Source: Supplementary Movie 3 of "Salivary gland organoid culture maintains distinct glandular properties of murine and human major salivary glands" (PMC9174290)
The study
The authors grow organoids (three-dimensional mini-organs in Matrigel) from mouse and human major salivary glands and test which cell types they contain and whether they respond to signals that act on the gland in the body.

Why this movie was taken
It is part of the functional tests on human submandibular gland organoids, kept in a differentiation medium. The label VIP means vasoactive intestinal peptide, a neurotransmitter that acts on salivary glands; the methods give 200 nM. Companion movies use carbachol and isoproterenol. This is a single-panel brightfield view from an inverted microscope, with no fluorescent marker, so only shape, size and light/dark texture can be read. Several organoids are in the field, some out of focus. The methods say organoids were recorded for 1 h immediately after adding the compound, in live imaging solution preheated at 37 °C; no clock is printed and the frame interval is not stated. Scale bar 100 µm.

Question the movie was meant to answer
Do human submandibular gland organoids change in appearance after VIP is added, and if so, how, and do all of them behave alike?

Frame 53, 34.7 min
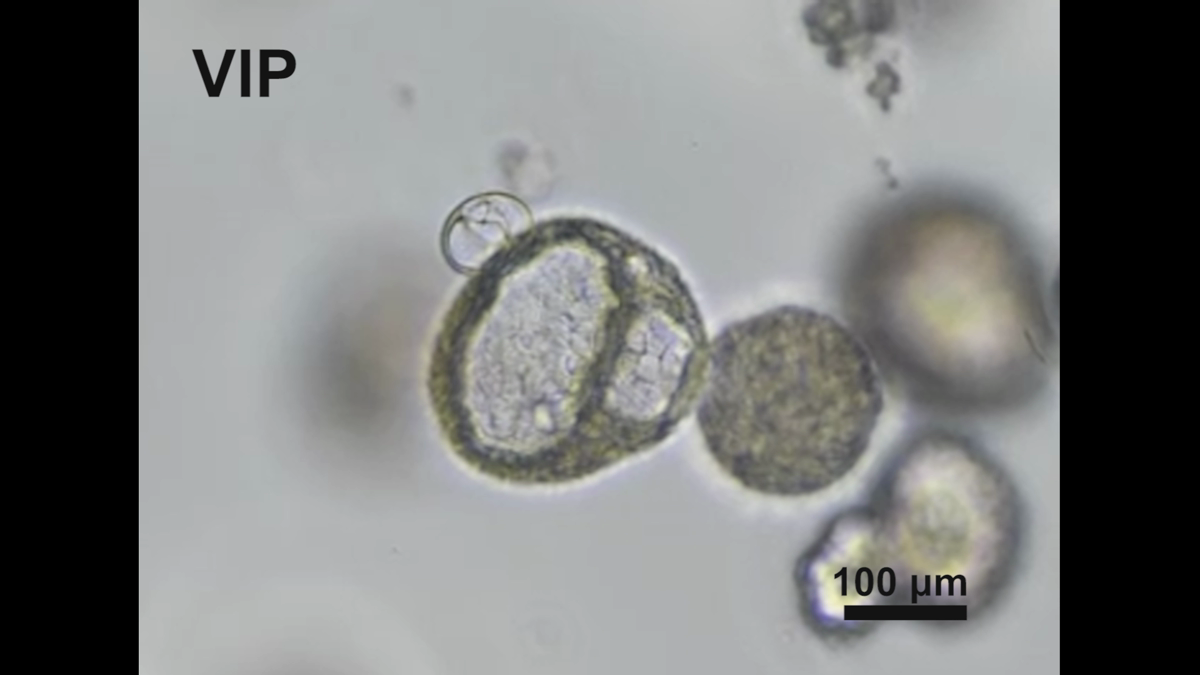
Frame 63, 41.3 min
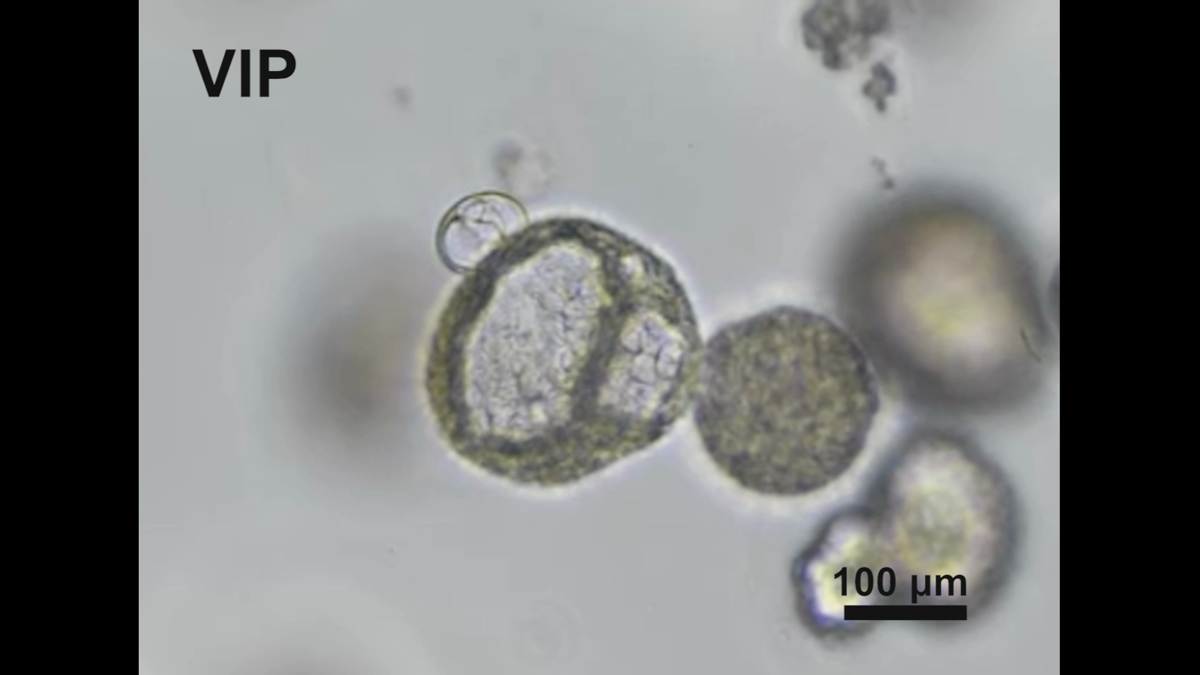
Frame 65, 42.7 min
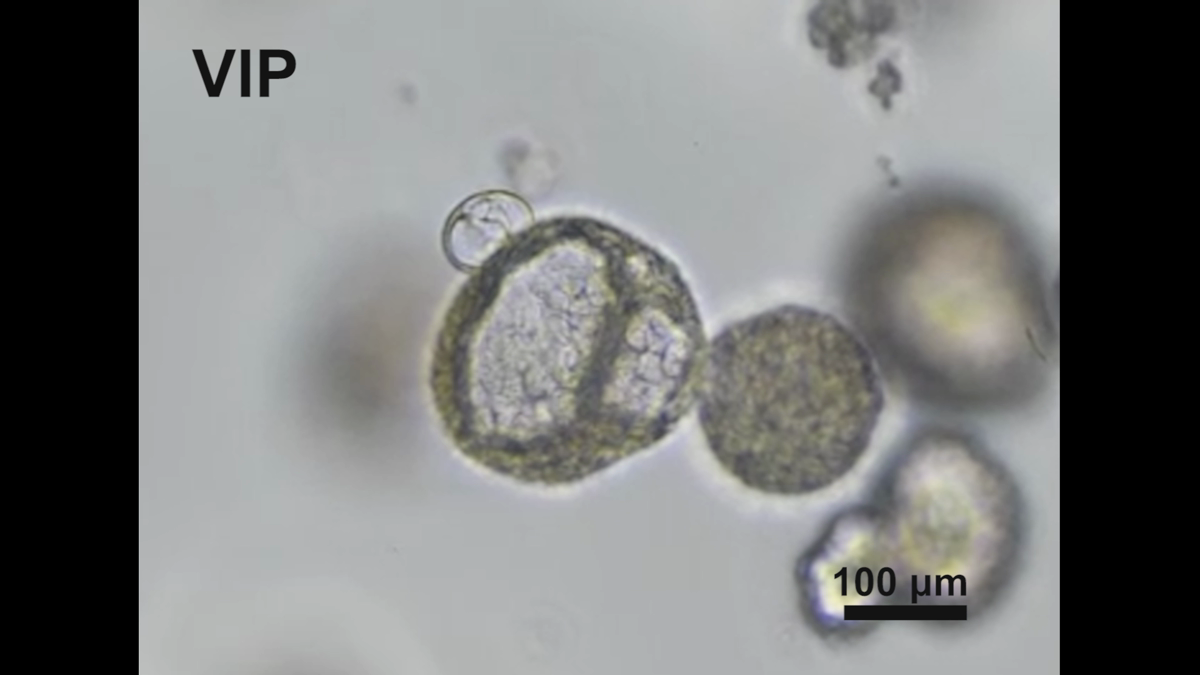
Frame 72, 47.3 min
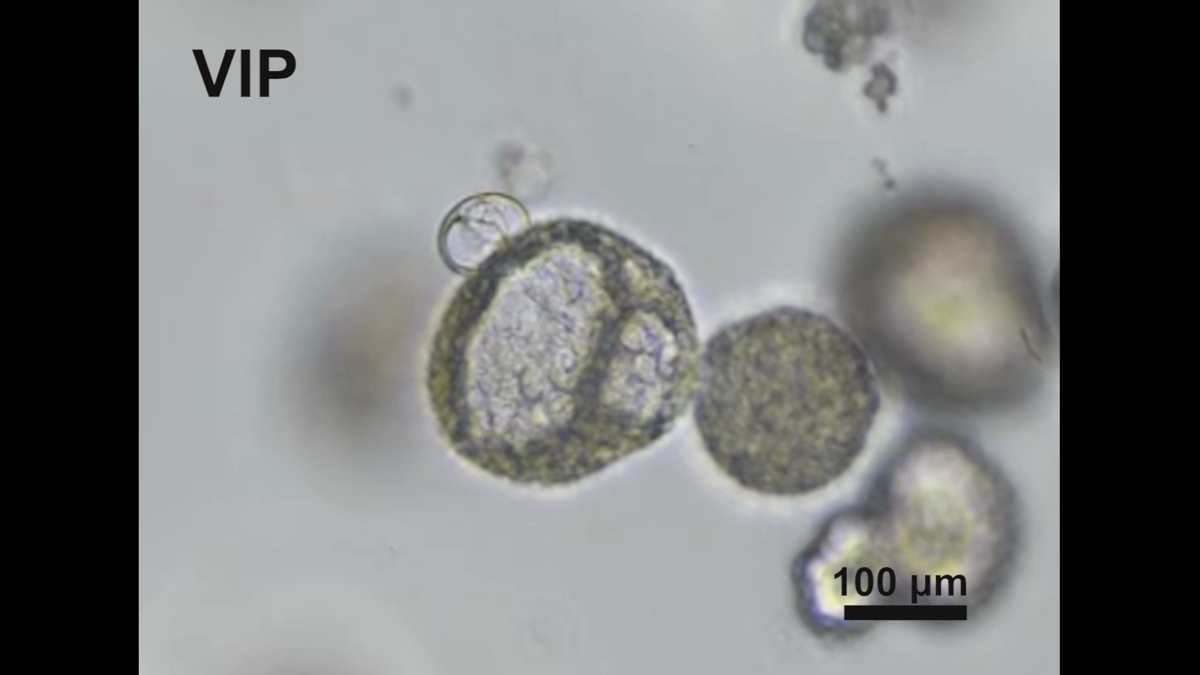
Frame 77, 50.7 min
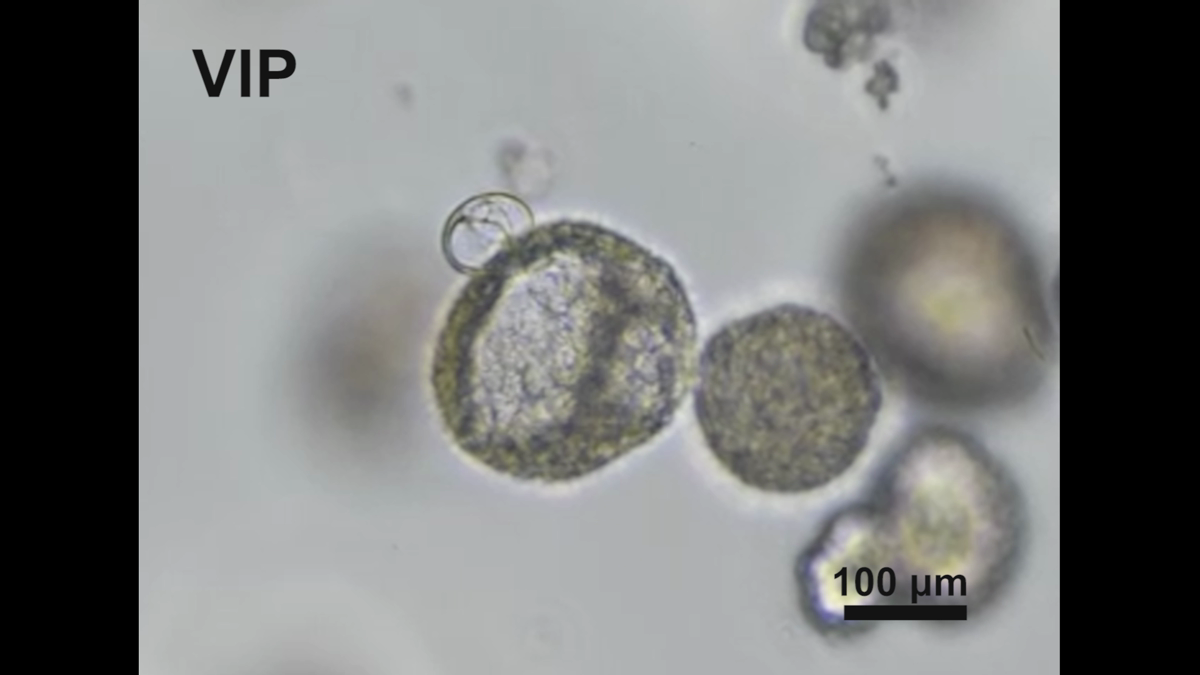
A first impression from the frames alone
The organoid loses fluid or tension in a staircase, with releases at a different site each time and roughly 6-7 min apart. Frames: the small lumen collapses near 30 min, the far end of the largest lumen recoils near 36 min, the second lumen's outer side folds near 43-44 min, and the outer contour moves in near 50 min, with near-pauses between. Established: sealed, pressurised epithelial shells such as Hydra and blastocysts can inflate slowly and release in steps when junctions open and reseal. Inference: secretion may keep recharging the wall until the next weakest region yields, or each release may shift load onto a neighbouring region. The spacing rests on four events and may be chance. Refilling is clear only after the second event, so this is at most a damped sawtooth.

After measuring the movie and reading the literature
One VIP-swollen mini-gland shrinks in abrupt steps
After swelling for about 35 minutes under VIP, one human salivary organoid with three cavities lost about a third of its gain in abrupt steps that struck different cavities, re-swelling partly after two of them; whether fluid leaked out was not tested.

What is missing comes first: no leak tracer, depth, junction marker, vehicle movie or second VIP organoid exists here, so the cause of the steps is untested. What follows is one organoid and five events.

The central organoid has three cavities. It swells to 38.5% above its starting area at about 35 min, then loses about a third of that gain. The loss is a staircase: a broken-line fit beats smooth curves over frames 45-91, with breaks at the visible events.

The steps differ in place. Near 30 min the small cavity loses a third of its area while the other two keep growing and the organoid does not shrink. At 35-37 min the largest cavity loses 11% as dark tissue fills its lower end. At 42-44 min the second cavity loses 15% and its side facing the neighbour blurs and folds. At 49-52 min both shrink and outer area falls 4.4%. A fifth step, not in the first report, begins at 58 min in the largest cavity. So 'a different site each time' holds for three of five events.

Re-expansion is clear after one of four outer drops, at about the earlier slope (+0.20 against +0.18% per frame), with the flow map also showing expansion. After the third event it is small, after the fourth absent, and at a stricter threshold the largest cavity does not refill after either. The second cavity did not grow between events 2 and 3. Damped sawtooth is therefore generous; one tooth is well shown.

Noise limits. The dense neighbour does not shrink at the events, but its contour dips by up to 1.9% elsewhere, so the outer drops of events 3 and 5 are secure only through their cavities. Object-wide shifts coincide with event frames, yet they occur at 51 of 90 frame changes and mostly without area loss. The tissue converges without rotating; tilt out of plane remains possible. The 6-7 min rhythm is not established, and extra drops at f41-43 and f72-74 break it.

Likeliest reading, about 55%: filled cavities leak or yield in turn while at least the largest still fills. Contraction, barrier damage and tilt stay open. Neither companion movie (0 of 2) shows such steps, but those organoids swelled far less.

The paper reports swelling at 1 h only. Inflate-and-collapse is known; the nearest paper opened models it in single-cavity pancreas organoids. What remains new is a minutes-scale sequence in separate cavities under a neurotransmitter, seen once. Deciding test: many multi-lumen organoids with luminal dye, z-stacks and vehicle.

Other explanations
1) Active contraction: about 17%. For: abrupt and local; KRT14/ACTA2 cells in such organoids (Fig. 3c). Against: no full relaxation within minutes; no reporter.
2) Barrier loss from age, light or imaging solution, not VIP: about 15%. For: net decline, weak later refill, no vehicle movie. Against: re-expansion after E2; companions do not decline. It could also be the trigger in the main reading.
3) Tilt, rolling or focus change: about 9%. For: wall texture changes near f75-79; small-cavity loss without outer loss at E1 could be a cavity leaving the plane. Against: in-plane rotation 0.3 degree or less, convergent flow. Out-of-plane tilt untested.
4) Encoder or stage steps: about 4%. For: object-wide shifts coincide with event frames. Against: shifts occur at 51 of 90 frame changes, mostly without area loss, and a shift does not shrink one cavity.
5) Regular clock (a claim on timing, not a cause): not distinguishable from chance with 4-5 events in 1 organoid.

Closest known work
Nearest: PMC7903752 (opened): pancreas organoids inflate, suddenly collapse and re-expand; modelled as secretion, rupture, leakage. Same: slow rise, fast fall, re-expansion. Differs: light-sheet recording at 30 min intervals over days, monocystic in the modelled set, unstimulated, collapse to about initial size. Left as new: minutes-scale steps in different cavities of one organoid exposed to a neurotransmitter, n=1.
PMC13571819 (opened): review of lumen oscillations (Hydra, blastocyst, intestinal organoids), the burst-heal oscillator and non-rupture alternatives; no multi-lumen sequence in the passages read.
PMC12238380 (opened): multi-lumen MDCK, pancreatic and epiblast systems; injection or osmotic shock speeds lumen fusion, and makes epiblast structures collapse. No sequential release in the passage read.
Abstracts only: PMC8664257 (Hydra inflation-deflation); PMC12807866 (permeability lowers lumen pressure); PMC8397473 (VIP and lumen formation in mouse salivary organoids).

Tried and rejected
Periodic clock (few, post-hoc events). In-plane rotation. CCh 1% outer dips as the same event: no consistent matching drop in its lumen. Failed measurements, not used: first neighbour contour (redone in 20), first companion contours (redone in 25), merged lumen masks (replaced in 31), threshold areas 0.58 and 0.64, patch correlation of organoids as a drift measure over the whole movie (organoid patches jump far more often than debris). Small-cavity area after about f75 is unreliable (texture).

